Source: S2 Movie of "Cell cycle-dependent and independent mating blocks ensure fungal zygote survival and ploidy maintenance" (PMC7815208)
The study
The authors film fission yeast (Schizosaccharomyces pombe) mating without nitrogen. They delete the meiotic signalling genes mei3 and mei2, singly or together, and ask what each does in the zygote, the cell formed when a P and an M gamete fuse.

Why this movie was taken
To follow a cell-division marker in mutant zygotes. Rows, top to bottom: mei3Δ, mei2Δ, mei3Δ mei2Δ. Columns, left to right: DIC; Rlc1-sfGFP (green), a myosin light chain that can report an actomyosin division ring; and cytosolic mCherry (magenta) from the P-cell-specific map3 promoter, whose entry into the unlabelled M partner reports cell fusion. Yellow outlines and arrowheads are the authors' annotations; the outlines mark zygotes they follow. Widefield time-lapse; the printed clock (hr:min) runs from 00:00 to 21:40 in the last usable frame, about 10 min per frame judging from the frame count. Scale bar 5 µm.

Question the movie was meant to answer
After partners fuse, where does Rlc1 go and what do the zygotes do in each genotype, and does this differ between them?

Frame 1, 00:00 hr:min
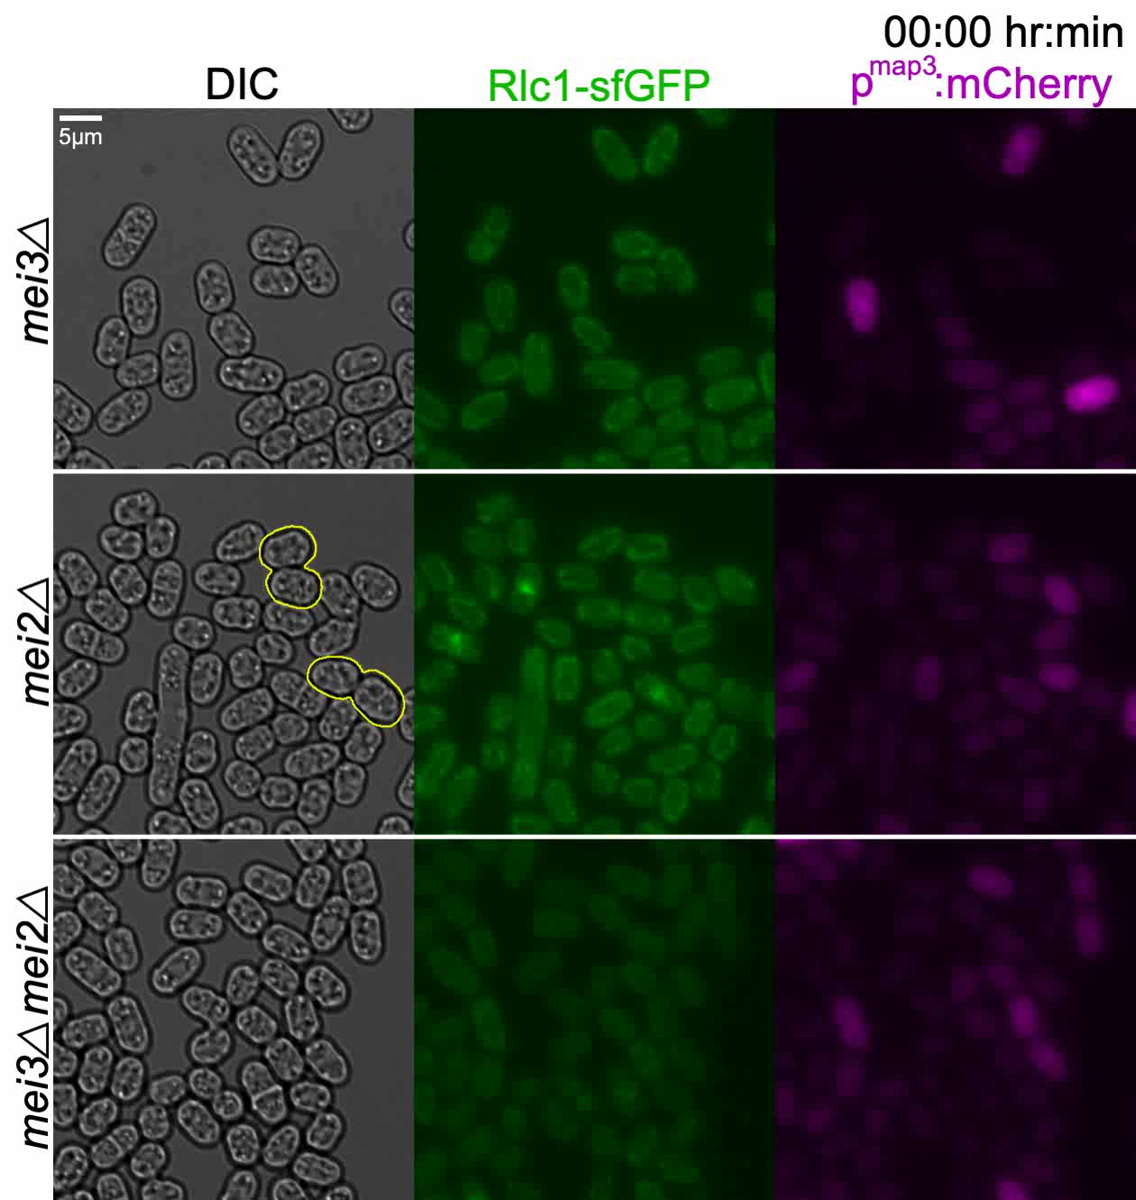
Fission yeast starved of nitrogen normally leave the mitotic cycle in G1, and P and M cells exchange pheromones, grow toward each other and fuse. In the zygote, factors from both partners together switch on mei3. From other work, Mei3 inhibits the Pat1 kinase, which frees the RNA-binding protein Mei2 to drive meiosis and sporulation. Removing either gene should block meiosis, so the movie asks what a zygote does instead, and whether losing Mei3 differs from losing Mei2. An Rlc1 ring across a zygote would mean it is building a division apparatus.

For now the populations are mostly gametes. P cells have turned on the map3 promoter to very different degrees, with a few far brighter than their neighbours. In both outlined mei2Δ pairs, mCherry is strong in one partner and faint in the other, so the cells are paired but their cytoplasms have not visibly mixed. Rlc1 is mostly diffuse, with faint enrichment at the cortex in places. A few unoutlined mei2Δ cells hold bright Rlc1 concentrations, which could be leftover division rings or actin-myosin at mating sites. One double-mutant cell still carries a septum, so some cells are probably only finishing their last division.

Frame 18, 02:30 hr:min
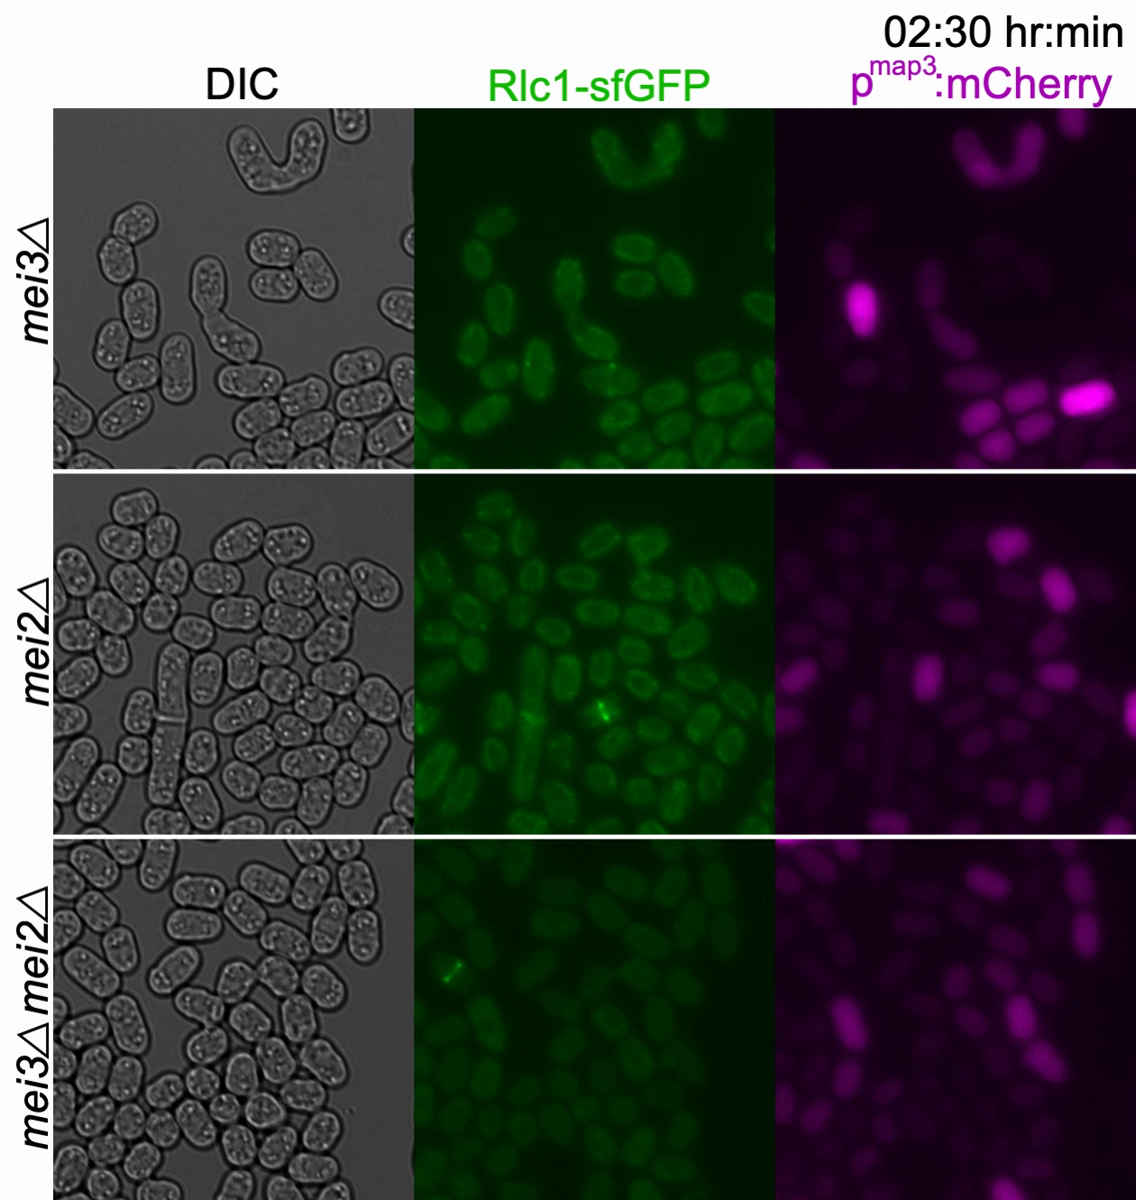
Mating has now reached fusion in the mei3Δ field. In the V-shaped pair, mCherry moves from the P cell into its dark partner between 01:00 and 01:30 and dims in the donor, as expected when one pool of protein is shared between two cell volumes. The contact then widens into a continuous U-shaped zygote. A second mei3Δ pair follows at about 02:00. Fusion therefore does not need Mei3, which fits with its induction only afterwards. Neither new zygote has an Rlc1 ring yet. Both outlined mei2Δ pairs remain unmixed, while several P cells brighten as map3 expression continues.

The clear Rlc1 rings are in cells that show no sign of fusion. The very long mei2Δ cell gathers Rlc1 at its middle from about 01:00, peaks near 02:00, then loses the signal as a septum appears, the normal order of cytokinesis. A smaller mei2Δ cell and one double-mutant cell have new rings or bars, probably last mitotic divisions before starvation arrest. These set a reference for later zygotes.

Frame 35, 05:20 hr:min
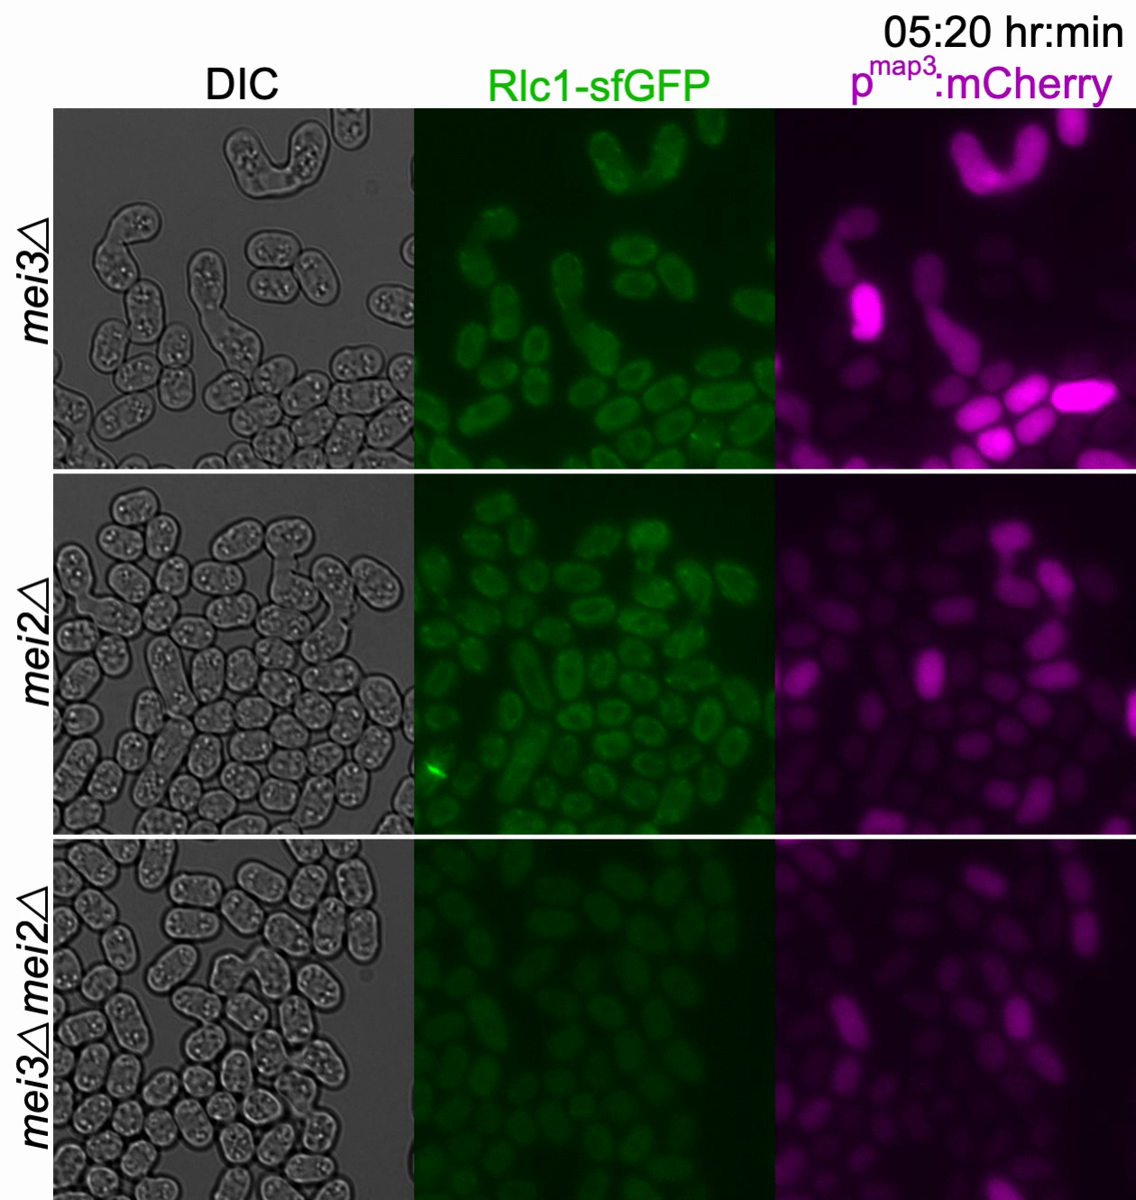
Mating now reaches fusion in all three strains. In the upper outlined mei2Δ pair, mCherry enters the partner between 03:00 and 03:30 as the P cell dims, and a neck then joins the two cells. An unoutlined pair beside it mixes at about 03:20. A third mei3Δ pair, which began as the two halves of one septated cell, has fused by 04:10; sister cells can mate in strains that switch mating type. In the double mutant, one bright P cell loses about a quarter of its mCherry between 03:10 and 03:30 while its partner gains some, and DIC shows a neck. A V-shaped pair nearby also joins by 03:50. Neither gene, nor both together, is needed for fusion.

The U-shaped mei3Δ zygote brightens well after mixing, so its P-type promoter may remain active, though mCherry maturation could contribute; unfused P cells brighten too.

No zygote has yet built a clear Rlc1 ring. Unmated cells still divide: two mei3Δ cells form rings near 03:00 that close by 03:30, and their daughters have separated by 05:20. The long mei2Δ cell has also split.

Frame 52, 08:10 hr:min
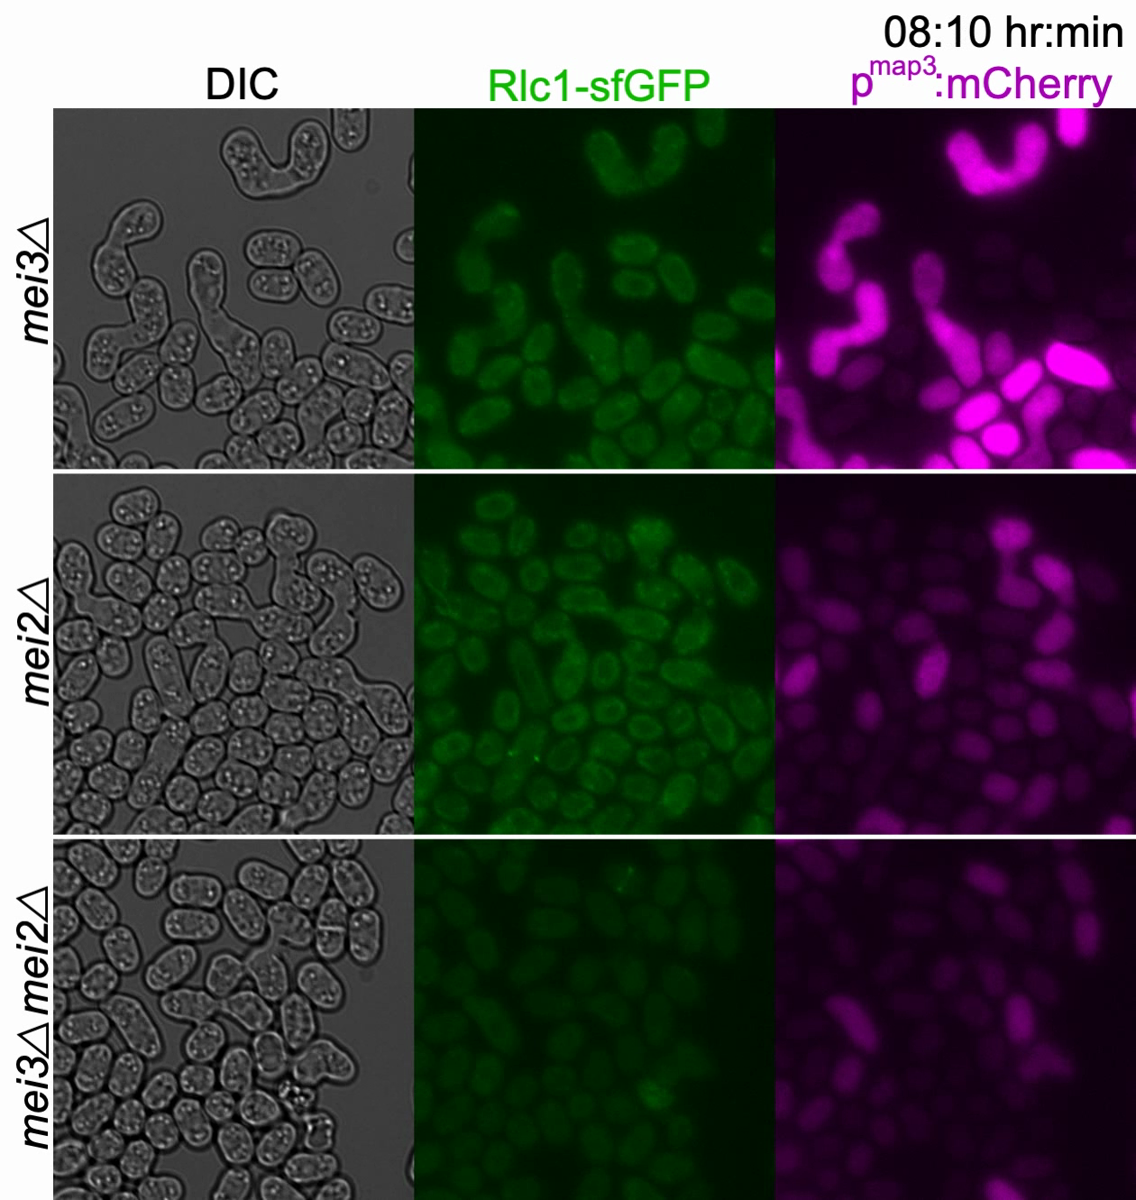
Mating continues in all three strains, and no zygote has yet clearly begun dividing. A fourth mei3Δ pair fuses between 05:20 and 05:50. Its P cell's mCherry enters the dark partner, but the donor stays brighter for about another hour, probably because exchange is limited by a small pore that then widens. The oldest mei3Δ zygotes, more than six hours after fusion, keep their shapes and build no Rlc1 ring, while the U-shaped one still brightens, so it has not simply died.

In mei2Δ, the second outlined pair mixes its mCherry between 05:50 and 06:10 and then opens into one continuous cell. The upper zygote has patchy Rlc1 in one lobe, but no ring.

Double-mutant zygotes start growing again. The V-shaped one sends an outgrowth toward a third cell and meets it by 07:50, and another becomes lobed. This resembles a gamete's mating growth, as if these zygotes still seek partners.

Unmated cells still divide: one double-mutant cell gathers Rlc1 at its middle by 06:10 and shows a septum by about 06:50. A nearby cell has collapsed, so its diffuse green signal is probably autofluorescence.

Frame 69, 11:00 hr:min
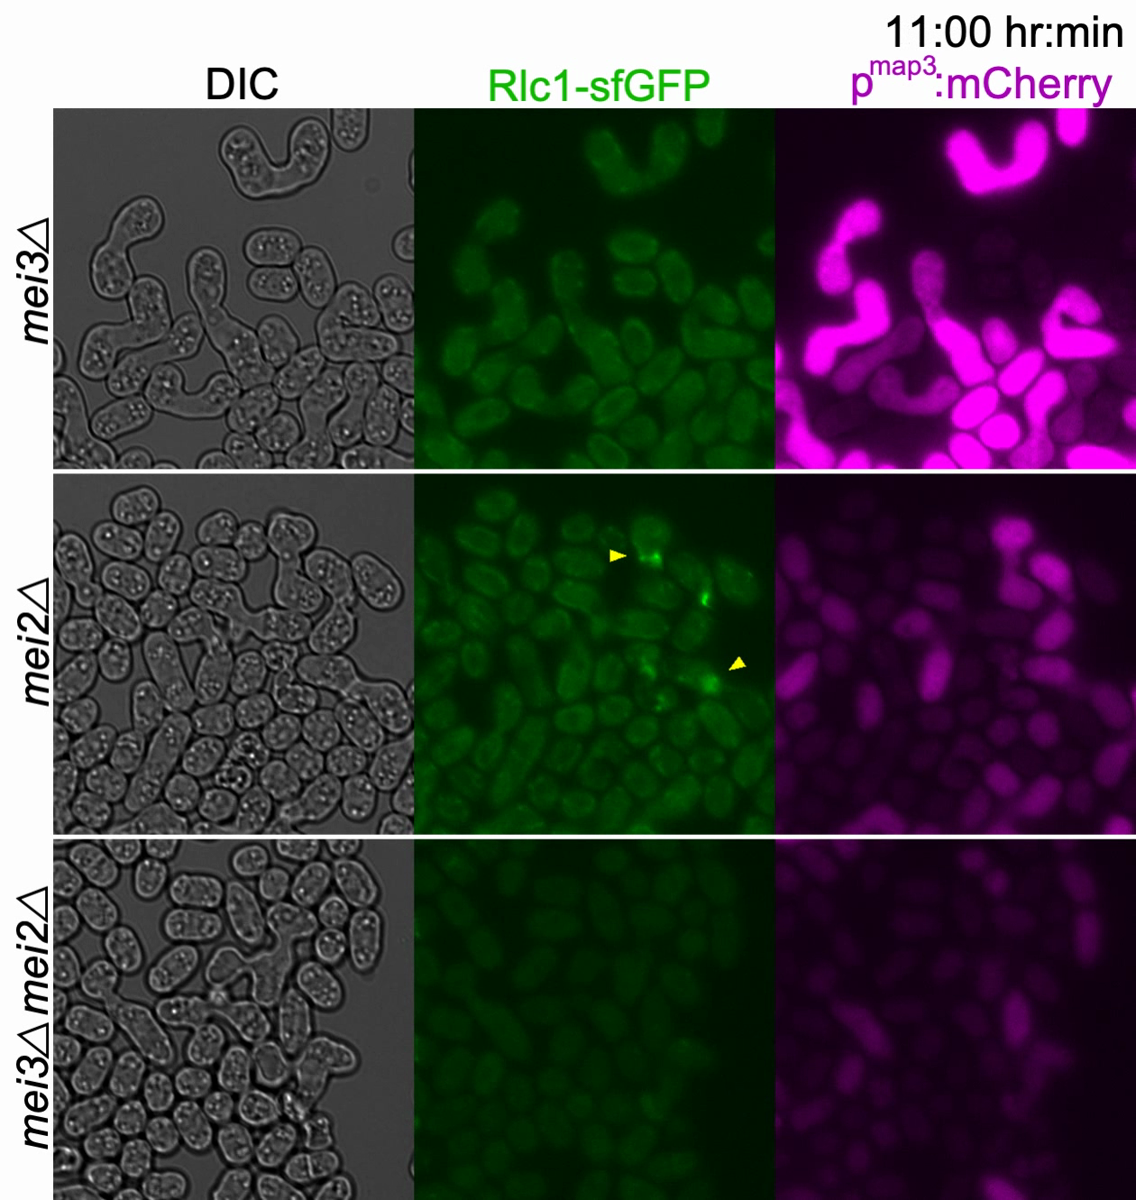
The mei2Δ zygotes now divide. On the far side of the field, one gathers an Rlc1 bar at its junction by 08:30; the bar tightens by 09:30, is almost gone by 10:10, and the lobes are pinched apart by 10:50, so actomyosin contraction completes a division. An unoutlined zygote beside the outlined ones collects Rlc1 at its narrow neck from 09:00. In the second outlined zygote, Rlc1 dots appear at the junction by 09:40, form a straight bar by 10:10 and condense by 10:50, as DIC begins to show a septum there. By 11:00 Rlc1 also gathers at the neck of the upper zygote, more than seven hours after fusion, too late to be fusion machinery.

The mei3Δ population keeps mating, with at least three more fusions, yet its oldest zygotes remain ringless after more than nine hours. Double-mutant zygotes lack rings too, though unmated cells there form them. The V-shaped one now looks continuous with the third cell it grew toward.

Mei3 thus appears to push a zygote into division without Mei2. Pat1 inhibition need not explain this: in a companion movie pat1Δ mei2Δ zygotes divide, but not when mei3 is also deleted.

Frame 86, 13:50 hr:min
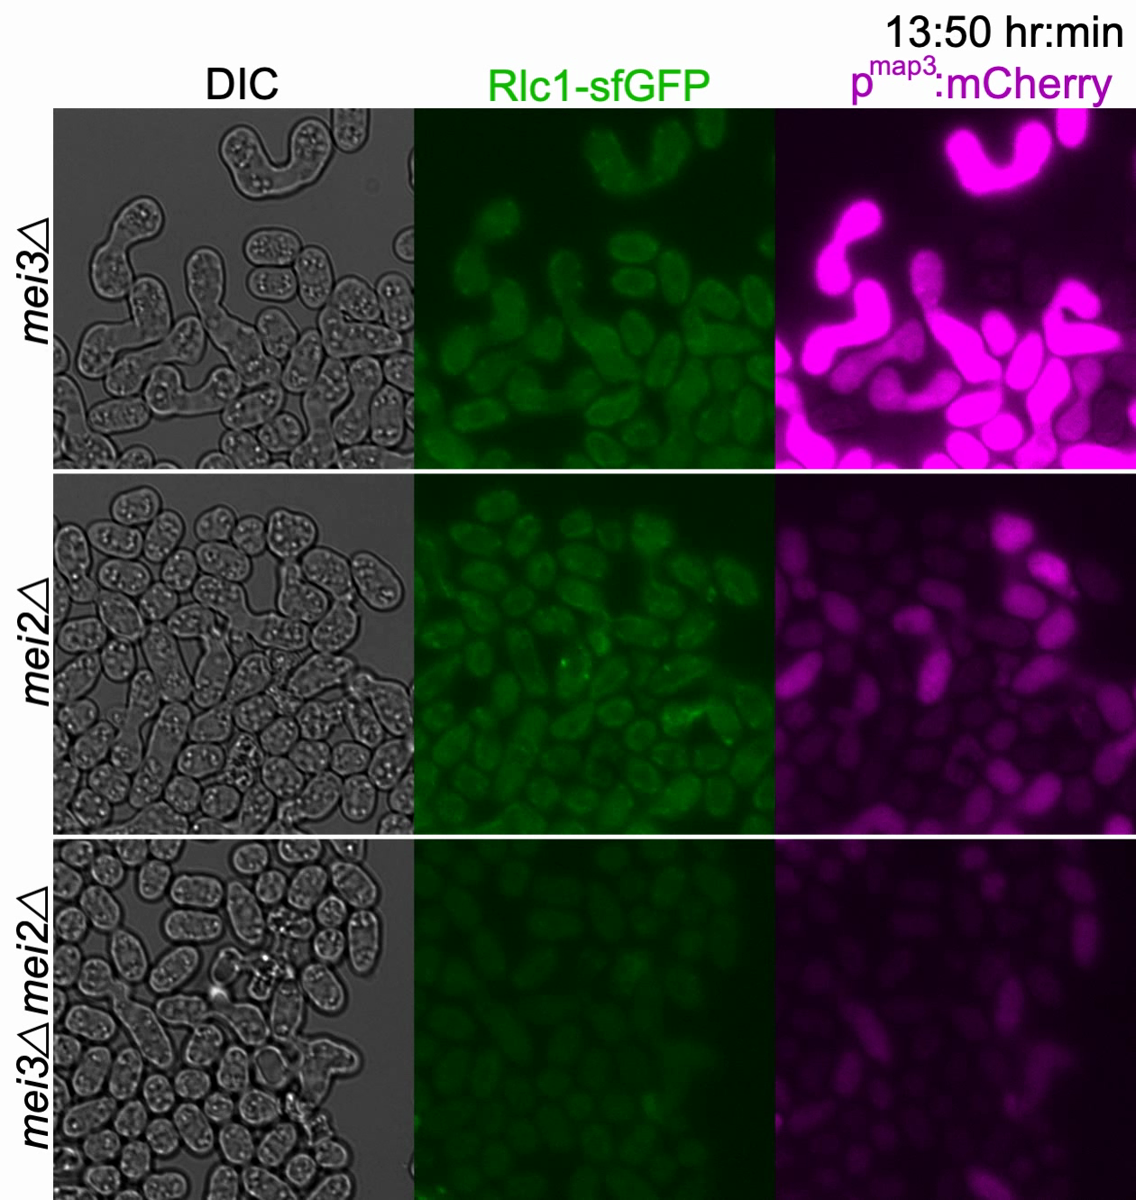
Two more mei2Δ zygotes complete division. In the second outlined one, the Rlc1 focus fades by 11:20 as a septum crosses the junction, and the two daughters come apart and round up at about 11:40. In the upper zygote, paired Rlc1 spots at the neck, probably the two sides of a ring, draw into a bright band by 12:00. Only a small spot remains at 12:20, and none by 12:50. A wall then closes the neck, and the mCherry bridging the lobes has a gap by 13:30. Myosin has therefore tightened ahead of septation, much as in unmated cells. The neighbouring zygote loses most of its neck Rlc1 after 12:30, with the neck partitioned in DIC. A late patch farther down lies by granular cells and may be unrelated glow.

The mei3Δ zygotes still build no rings, the oldest over twelve hours after fusion, although dimmer ones keep brightening.

Double-mutant zygotes mate again instead. The three-part cell collapses in all its lobes at once near 12:20, as a shared cytoplasm would. A second zygote receives mCherry from an adjoining P cell at about 13:20: the donor drops by about a sixth as the zygote gains about as much. Zygotes without both genes evidently can refertilise.

